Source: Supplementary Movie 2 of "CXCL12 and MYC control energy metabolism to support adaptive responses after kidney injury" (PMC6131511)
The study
The authors use a two-photon laser to destroy part of the pronephric (embryonic kidney) duct in living zebrafish embryos, film the duct cells afterwards, and test what chemokine signalling, Myc and energy metabolism do in the response.

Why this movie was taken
It is part of the basic description of duct injuries. The duct of one 2-day-old NaK-atp1a1a.4:mCherry transgenic embryo was injured at two positions at once, isolating a patch of duct cells between them. The mCherry signal of the duct is shown in grey. Single panel, confocal maximum projection; cranial is left. Blue balls mark tracked cells; coloured lines are their tracks (early blue, late white); green arrows summarise net displacement over the whole movie. Scale bar 10 µm. The movie description says four hours of imaging, but the figure legend gives 0–9 h for the tracks; the methods give one stack every 3 min. The printed clock (0 to 1 min 51 s) seems to count frames, not real time.

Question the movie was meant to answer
How do cells in different parts of the isolated patch, and in the duct on either side, behave after two simultaneous injuries?

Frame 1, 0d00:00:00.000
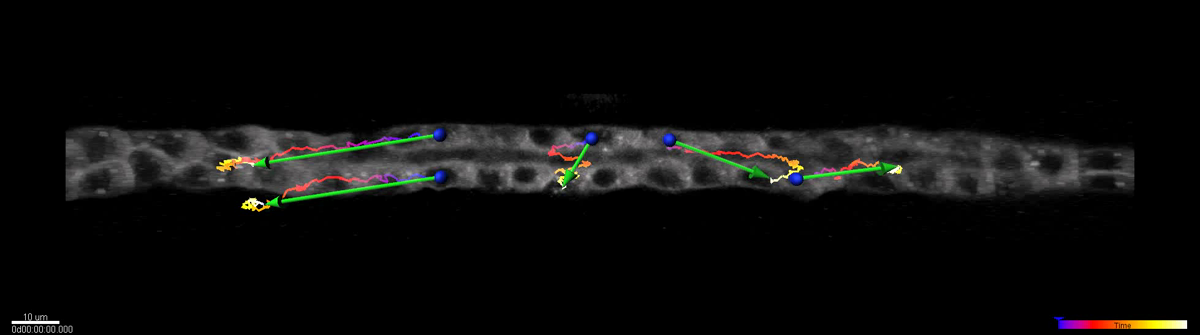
The pronephric duct is a single-layered epithelial tube that carries filtrate from the glomerulus caudally to the cloaca. Its cells rely on Na⁺/K⁺-ATPase, normally basolateral, to drive ion transport, and the atp1a1a.4 transgene marks them with mCherry. Here the duct is still a continuous epithelium: two rows of cells, seen as labelled cytoplasm around dark ovals that are probably nuclei, flank a darker axial band that fits the lumen. The basal outlines are smooth and I see no gap, so either the laser has not yet fired or the damage has not yet shown itself.

Two simultaneous injuries will isolate a patch of duct cells with a free edge at each end. This asks whether cells move toward the nearest wound or share one tissue-wide direction. The distinction matters because, in other work, uninjured pronephric cells migrate collectively toward the glomerulus at this stage. Cranial movement alone could therefore partly reflect that developmental drift, whereas caudal movement would be harder to explain by it.

The overlaid tracks already summarise the whole recording: two cells will go cranially, two caudally, and the one between them will make little net progress along the duct. None of that movement has happened yet.

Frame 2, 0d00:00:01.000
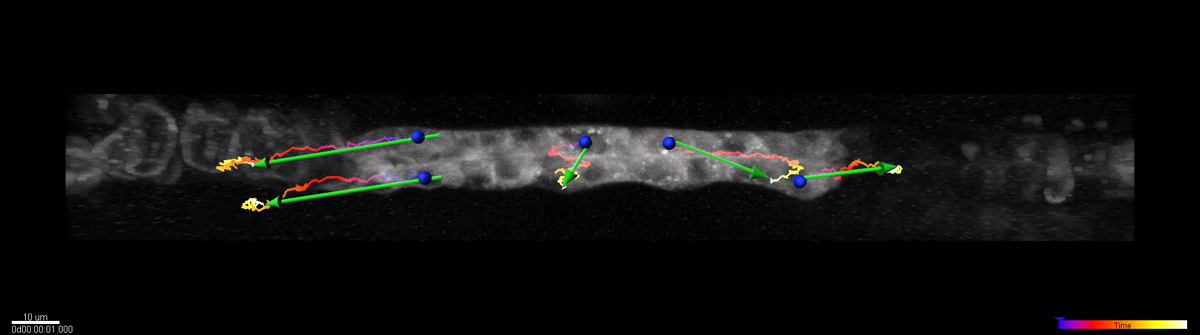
The laser has now destroyed the duct on both sides, isolating a patch roughly 100 µm long with a free edge at each end, so the first frame was the pre-injury duct. Each gap is roughly 50 µm long. The cranial gap holds only faint, rounded, ring-like remnants, while the caudal gap is almost empty apart from a few labelled fragments. Labelled duct survives beyond each gap. Ruptured cells probably spilled their mCherry. Bleaching could add to the dimming, but not explain the rings.

The patch cells keep their mCherry, so their membranes are probably largely intact. Their apparent brightening may be a display change, since background noise rose too. The axial lumen is harder to follow, perhaps because the cut tube has lost its fluid and collapsed.

The two cranial tracked cells sit about 4 µm closer to their wound, and the caudal cells have barely moved. This single step, spanning the injury, could be tissue shift or relaxation, so it does not yet show migration.

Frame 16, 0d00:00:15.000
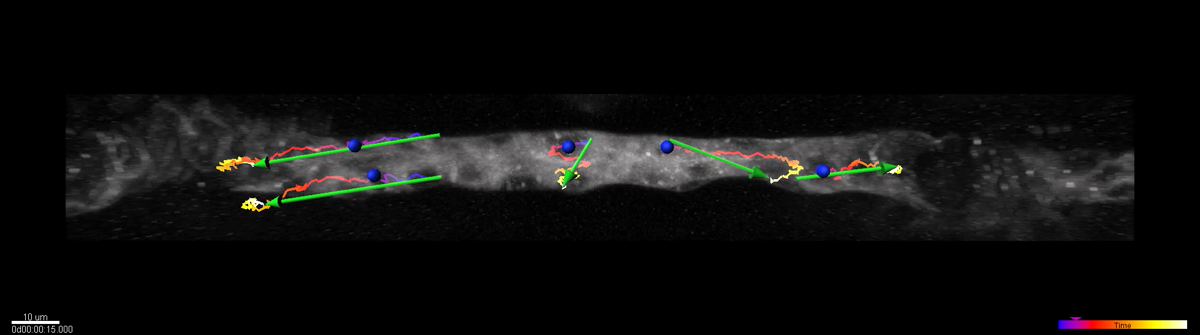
The isolated patch is now spreading from both free edges, and the two ends pull it in opposite directions. The two tracked cells nearest the cranial wound advance about 13 and 11 µm into it, while the cell nearest the caudal wound moves about 5 µm caudally. Cranial movement continues without slowing, which favours active migration over relaxation of the cut tissue. Deeper in the patch, one cell shifts only 3–4 µm cranially and the next barely moves.

Both edges send extensions well ahead of the tracked cells: a pointed one along one side of the cranial front, reaching just over 20 µm beyond the cut edge, and thin fins along both sides of the former tube caudally, reaching about as far. Edge cells are therefore probably flattening and crawling, perhaps along basement membrane, which survived laser ablation of zebrafish kidney tubule in other work (PMC4092191).

The cranial segment responds too: its cut end rounds into a cap and moves several micrometres caudally, against developmental drift. The outer tracked cells are now about 18 µm farther apart, so the patch is stretching rather than drifting as a whole.

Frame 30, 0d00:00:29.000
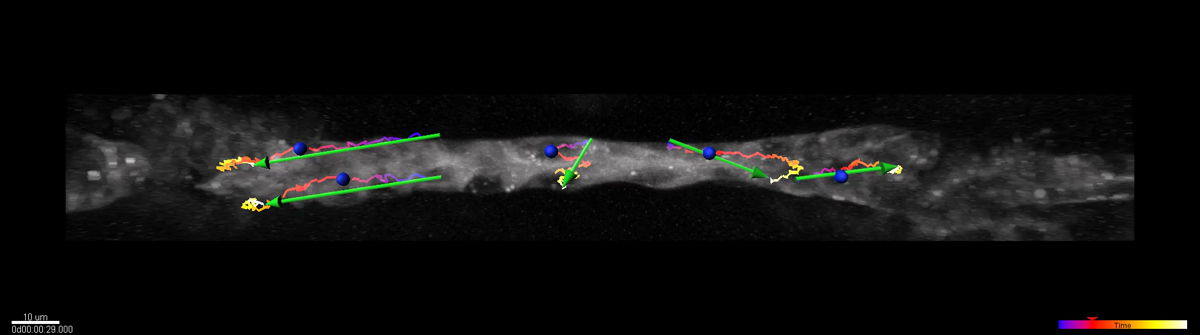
The patch is now splitting its movement internally, because followers have been recruited toward the caudal wound. The inner caudal cell, nearly still before, moves about 9 µm caudally, more than half of it late, while the cell ahead of it advances only about 4 µm and nearly stalls. The follower therefore closes up on its leader, a delay that suggests a pull or signal passing inward from the free edge; these tracks cannot separate the two. The central cell shifts 3–4 µm cranially, then stops, so the divide lies between it and the inner caudal cell, now about 13 µm farther apart. The duct between them narrows, as expected if a limited number of cells is being stretched.

The caudal gap closes from both sides. A dark space more than 10 µm across, cupped by the patch's extensions, shrinks steadily and disappears, while the caudal segment itself advances about 10–12 µm cranially. Labelled tissue now spans the gap, although overlap in the projection means a sealed contact or restored lumen is unproven. The cranial pair keeps migrating, by about 12 and 7 µm, behind a tapered front, but the cranial gap is still open.

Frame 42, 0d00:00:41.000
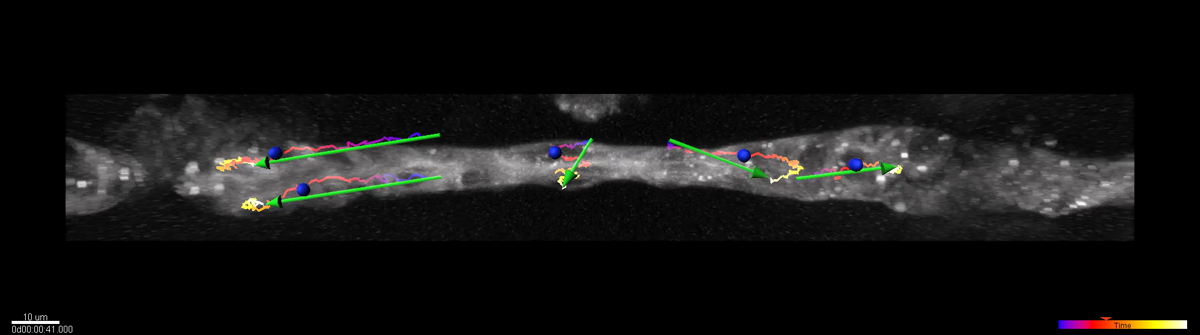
The patch is still being stretched from both ends, but the two fronts now advance at different times. Of the cranial pair, the lagging cell gains about 9 µm, mostly early, and then pauses, while its leader creeps forward about 5 µm. Caudally, the inner cell moves first: it gains about 4 µm while the outer cell is still stalled, and only then do both advance, for totals of about 7 and 3 µm. The patch cells therefore bunch toward both wounds. A follower that starts before its tracked leader is not simply being towed by it; its own crawling, a shared signal or pull from untracked neighbours would fit.

The central cell shows no net progress, and the gap to its caudal neighbour widens by another 6–7 µm. The narrow waist there, between broader ends, suggests that existing cells are being redistributed; I see no division.

The caudal segment now faces the patch as a broad, blunt front, with only dim tissue between them. Its fuller shape and bright puncta appear abruptly with a field-wide change, probably refocusing, so they do not prove sudden growth or that the tube has rejoined.

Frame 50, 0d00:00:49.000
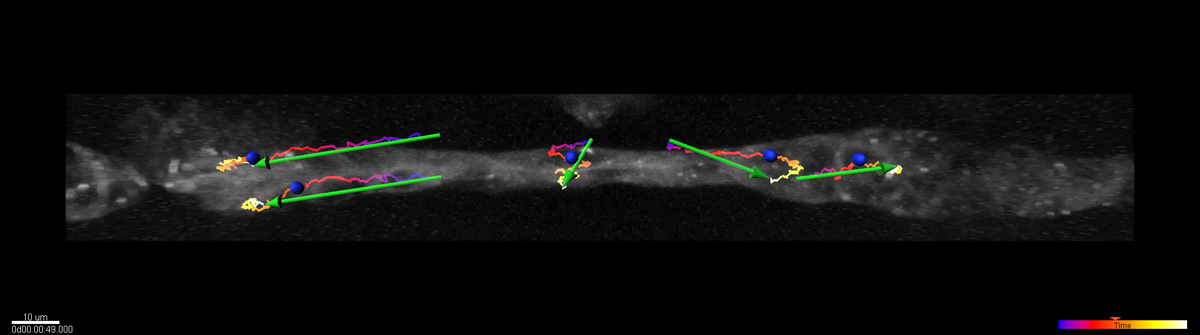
The divide between cranial and caudal movement is not fixed to one cell: the central cell now reverses and moves about 3 µm caudally, still ending cranial of where it started. Its reversal follows the inner caudal cell, which moves first and gains 5–6 µm. This order fits pull or recruitment spreading inward from the caudal wound, although one wandering cell cannot prove it. The outer caudal cell gains less than 1 µm, so its follower closes to within about 18 µm. The caudal end is probably crowding while stretch shifts toward the cranial half, where the central cell and cranial pair separate by about 4–8 µm.

Cranially, the lead cell adds 4–5 µm, mostly late, while its neighbour nearly stops. The patch and cranial segment now taper toward each other and meet at a thin neck, suggesting first contact, though not an open lumen. Caudally, dim tissue appears continuous across the gap. The late fading is field-wide, so it is not evidence of cell loss.

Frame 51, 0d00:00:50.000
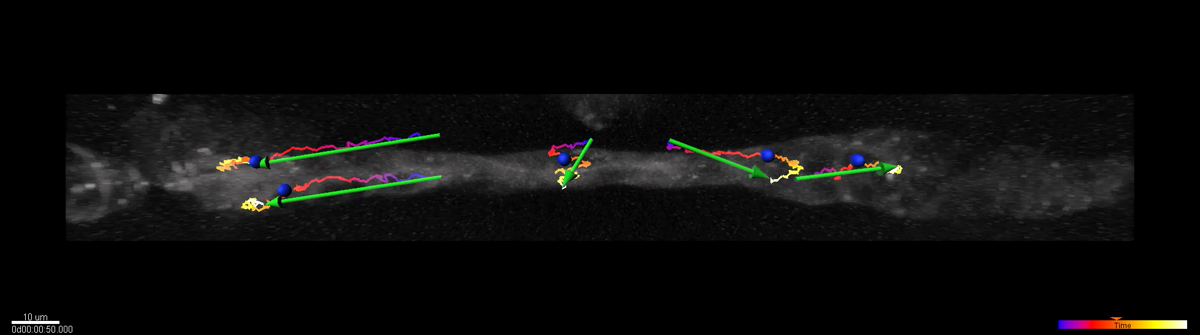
The isolated patch shows no clear new behaviour over this single step. Its cells keep their order, its middle stays narrow and its caudal end stays broad. The lagging cranial cell gains about 2.5 µm toward its wound while its leader slips back about 1 µm, so the follower closes up, as would be expected if the front is stalling. However, that step is several times the cell's earlier average per frame. The central cell also moves back about 1.5 µm cranially, and the caudal pair by about 0.5 µm.

These changes coincide with a field-wide dimming and an abrupt change in the cranial segment's appearance, probably a focus or position change, so they may not be migration. The central cell's return is therefore too doubtful to count against its recruitment by the caudal wound. The thin cranial neck is now harder to resolve, leaving contact there unproven.

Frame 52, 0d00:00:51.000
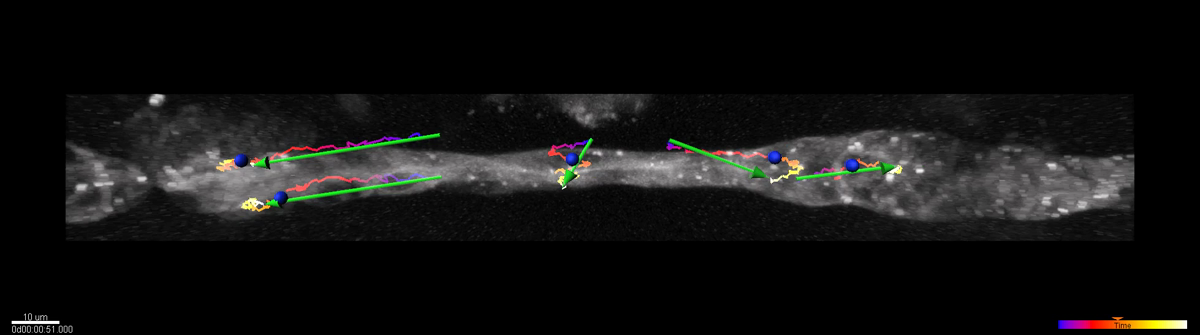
The patch keeps its two-ended shape, and the recovered signal shows how far the caudal gap has filled: labelled tissue still runs from the patch's broad caudal end into the caudal segment with no obvious break. The brightening is field-wide, so it reflects restored focus or detection, and the tissue was there already. It confirms that the earlier fading was not cell loss. Cranially, the tapered patch and cranial segment again seem to touch at a thin neck. Neither junction shows a clear lumen, so contact is better supported than a reopened tube.

The lead cranial cell ends about 3 µm nearer its wound and the inner caudal cell about 1 µm nearer its own, but the outer caudal cell slips back about 1 µm. The central cell's 1.5 µm caudal step cancels its previous return. These steps coincide with the imaging change and are too small to reveal new behaviour. The narrow middle still fits stretching of existing cells.

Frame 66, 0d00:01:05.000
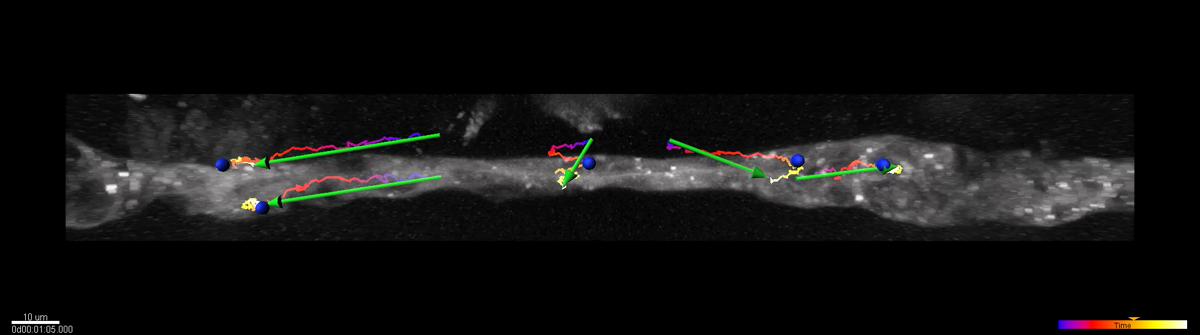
The patch is now consolidating its cranial junction: the thin neck to the cranial segment thickens steadily to nearly twice its width, and its notched margins smooth into a continuous bridge. Cells have probably spread or slid into the contact from one or both sides. This strengthens the case for rejoining, but no continuous lumen is visible.

Migration continues behind both junctions. The cranial pair advance about 4 µm each, the follower early and the leader mostly late. Caudally, the outer cell ends its stall and gains 6–7 µm, and its follower gains about 5 µm, so the crowding I described has eased. Apparent closure of the caudal gap has therefore not stopped these cells, perhaps because the contact is immature or guidance persists.

The central cell moves 3–4 µm caudally, then halts near its original axial position. It moves before its caudal neighbour gains much, so a simple pull relayed cell by cell from the caudal wound now looks less likely. The narrow middle still lengthens.

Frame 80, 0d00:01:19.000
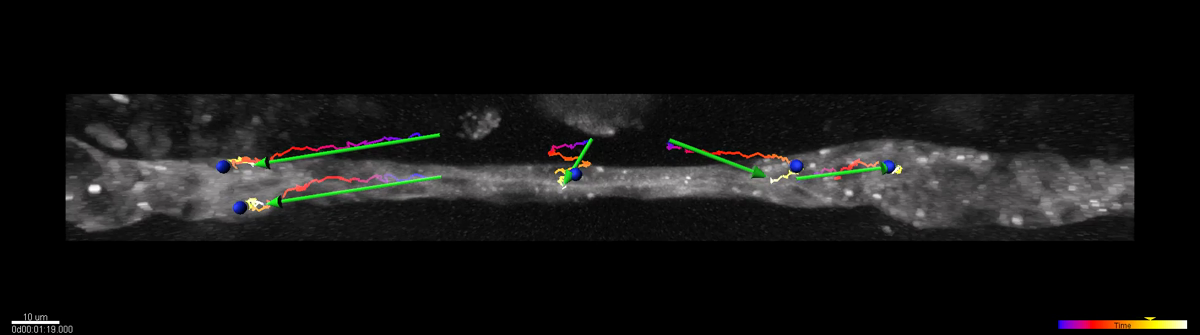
The patch is shifting from advancing into the wounds to building up its junctions. Four of the five tracked cells now make little net progress: the lead cranial cell only fluctuates, the inner caudal cell stands still, and the outer caudal cell gains about 3 µm and then gives back more than half. Only the lagging cranial cell keeps migrating, by 4–5 µm in small steps, so it closes up on its leader. Contact with the cranial segment is probably restraining the front while followers add material behind it.

Consistent with this, the cranial bridge thickens by roughly another half and its remaining notch becomes shallower. No continuous lumen is evident there.

The central cell moves about 7 µm cranially, then returns about 4 µm, while its caudal neighbour stays put. My earlier description of it halting was therefore premature: it keeps wandering near the divide, perhaps under balanced pulls or weak guidance. The middle remains thin but continuous, so stretching has not broken it.

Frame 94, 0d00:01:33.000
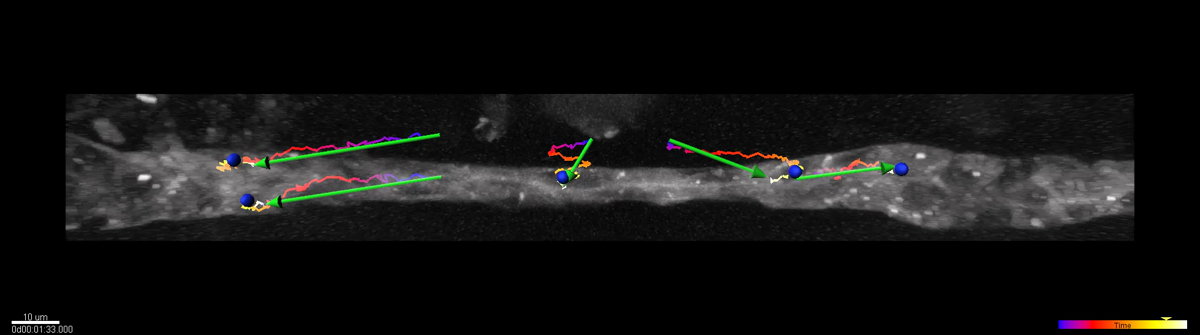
The patch's cranial pair no longer advances: both cells waver by 1–2 µm and end about 2 µm farther from their wound, and the lagging cell, the last still migrating, has now stopped too. The junction ahead of them shifts caudally by a similar amount while the thin middle does not, so this is not drift of the whole tissue. The junction still fills out, its lower notch flattening further.

The change comes with a new development in the cranial segment. A dark, rounded space opens inside it, and the labelled wall at the caudal end of this space moves about 10 µm toward the patch. Bright puncta shift by several micrometres between frames around it. The segment's lumen is probably swelling with filtrate that cannot yet pass the patch; obstructive dilatation is common after laser injury of this tubule (PMC4092191). A vacuole or unlabelled cell would look similar, and the puncta alone do not demonstrate flow.

Caudally, the outer cell gains 2–3 µm midway and then holds, while its follower stays put, so residual caudal movement is not transmitted inward here. The central cell wavers and ends about 3 µm cranially, still without a consistent direction.

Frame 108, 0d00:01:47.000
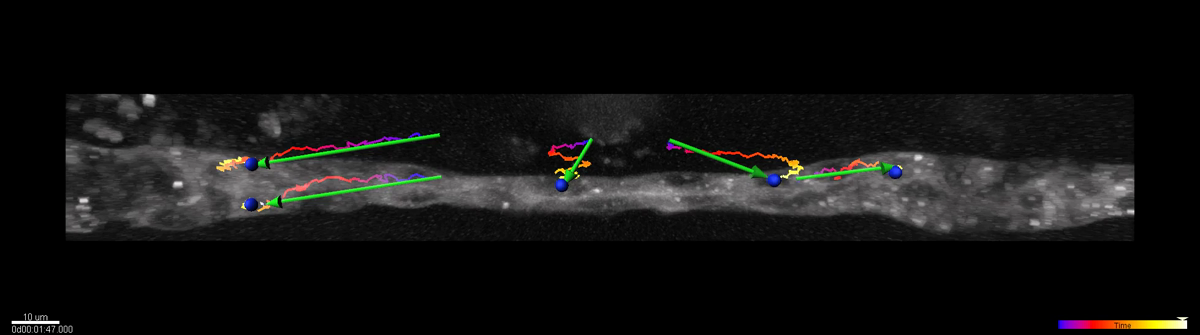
The patch is now shortening from both ends, and its cranial end is probably being pushed. The dark space in the cranial segment enlarges further, its rounded end advancing another 6–7 µm caudally, and the junction and lead cranial cell shift about 4 µm the same way. The lagging cell, the tissue behind it and the central cell barely move along the duct, so this end is being compressed rather than drawn back by recoil of a stretched patch. Trapped filtrate, or caudal crawling of cranial duct cells, could supply the push.

At the other end, the inner caudal cell reverses and moves 4–5 µm back toward the thin middle, while the outer caudal cell slips back only about 1 µm, so the pair separate again. A dark oval in the middle, probably the nucleus of an untracked cell, also travels several micrometres cranially past a bulge in the duct margin that stays almost fixed. Cells are therefore probably rearranging rather than being carried by whole-tissue drift. Relaxation of stretch, refilling of the thinned middle or resumed cranial migration could drive this; these tracks cannot separate them. The middle has not clearly thickened, and no lumen runs through either junction.

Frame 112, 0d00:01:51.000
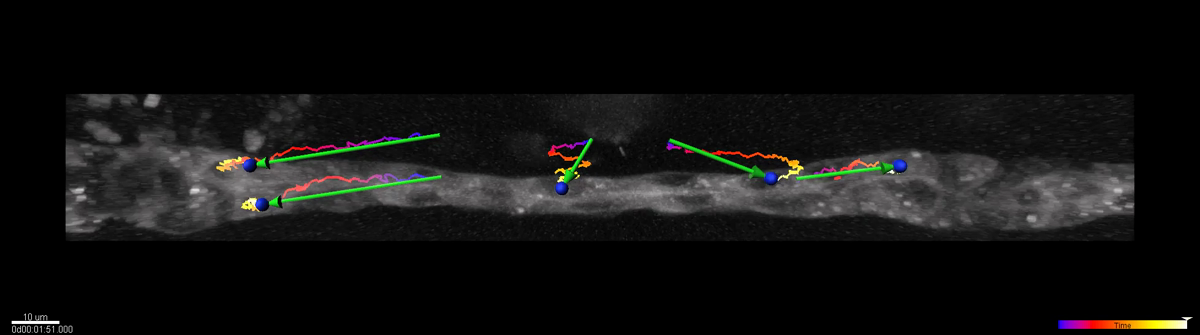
The patch ends the recording bridged at both ends, with no clear new behaviour. The inner caudal cell's retreat slows to less than 1 µm, the outer caudal cell dips back and recovers to finish about 1 µm nearer its wound, and the central cell holds its axial position. The lagging cranial cell ends about 2 µm farther from its wound, but almost all of this is one final step, so it does not establish renewed retreat. The dark space in the cranial segment still abuts the junction as a rounded, apparently blind end.

Over the whole recording, including the injury step, the cranial pair move about 40 µm cranially and the caudal pair about 22 µm caudally. The central cell ends only about 6 µm cranially, with a larger sideways shift that may reflect narrowing or tissue drift. Cells therefore mainly advance toward their nearest wound around a wandering divide. Developmental drift may contribute to the cranial bias, but cannot explain the caudal movement. The two gaps began similar in length, and the caudal segment came farther to meet the patch than the cranial segment did, which left the patch less of the caudal gap to cover.

The middle remains thin and continuous, consistent with stretching of existing cells. Neither junction shows a continuous lumen, so restored flow remains unproven.

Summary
The pronephric duct is an epithelial tube whose cells normally stay joined around a lumen; a break frees cells to migrate and restore continuity. Clock times here count frames, so real durations are uncertain. The duct is intact at 0:00; by 0:01 two injuries isolate a roughly 100 µm patch, with a gap of about 50 µm on each side. From 0:01 to 0:29 its ends spread in opposite directions behind thin extensions at both edges, and an inner cell follows its caudal neighbour after a delay. The middle narrows to about half its original width and stays continuous, probably because a limited number of cells is being stretched. Labelled tissue spans the caudal gap first, by 0:29, as the caudal segment advances to meet the patch. The cranial gap closes later, at a thin neck around 0:49–0:51, which thickens while most advance stops, consistent with contact restraining migration. From about 1:19 a dark space, probably swollen lumen, opens in the cranial segment and the cranial junction shifts caudally. From 1:33 the inner caudal cell also moves back about 5 µm. The duct ends bridged, but no restored lumen is shown.

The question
The movie answers this for the patch and partly for the flanking duct. Within the patch, direction depends on position: cells mainly approach the nearer wound. The cranial pair finish about 40 µm cranially and the caudal pair about 22 µm caudally, while the central cell wanders and ends only about 6 µm cranially. Frames 0:00, 0:29 and 1:19 show this best. The caudal movement cannot be explained by cranial developmental drift. Both flanking segments also move toward the patch: the caudal segment advances cranially by roughly 20 µm by 0:49, mostly before 0:41, and the cranial segment's end moves under 10 µm caudally by 0:15–0:23. No flanking cells are tracked, so these are tissue movements. One embryo and five tracks cannot establish the guiding cue.

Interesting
Late in repair the patch shortens. The lead cranial cell and its junction shift about 6–8 µm caudally after 1:19 while the tissue behind them hardly moves, as if the swelling cranial segment pushes them. I am confident of the shift, moderately of the push. Draining the cranial segment or blocking filtration would test it. The inner caudal cell's return could be relaxation of stretch, refilling of the thin middle or resumed cranial migration; laser-cutting the middle and measuring recoil would test tension.

The divide lies near a wandering central cell, which moves caudally at 0:41–0:49 and both ways at 1:05–1:19. It may feel balanced pulls or weak guidance; confidence is moderate because this is one cell. Varying patch length, or injuring only one end, would test whether the divide follows wound distance.

Cranial cells travel almost twice as far as caudal ones, although the gaps began similar. The caudal segment came farther to meet the patch, and it met the patch earlier, so the patch had less to cover there; developmental drift could underlie this and also speed the cranial cells. I am fairly sure of the difference here, but not that it is general. Tracking uninjured ducts and blocking filtrate flow, which inhibits normal pronephric migration (PMC3399848), would separate them.

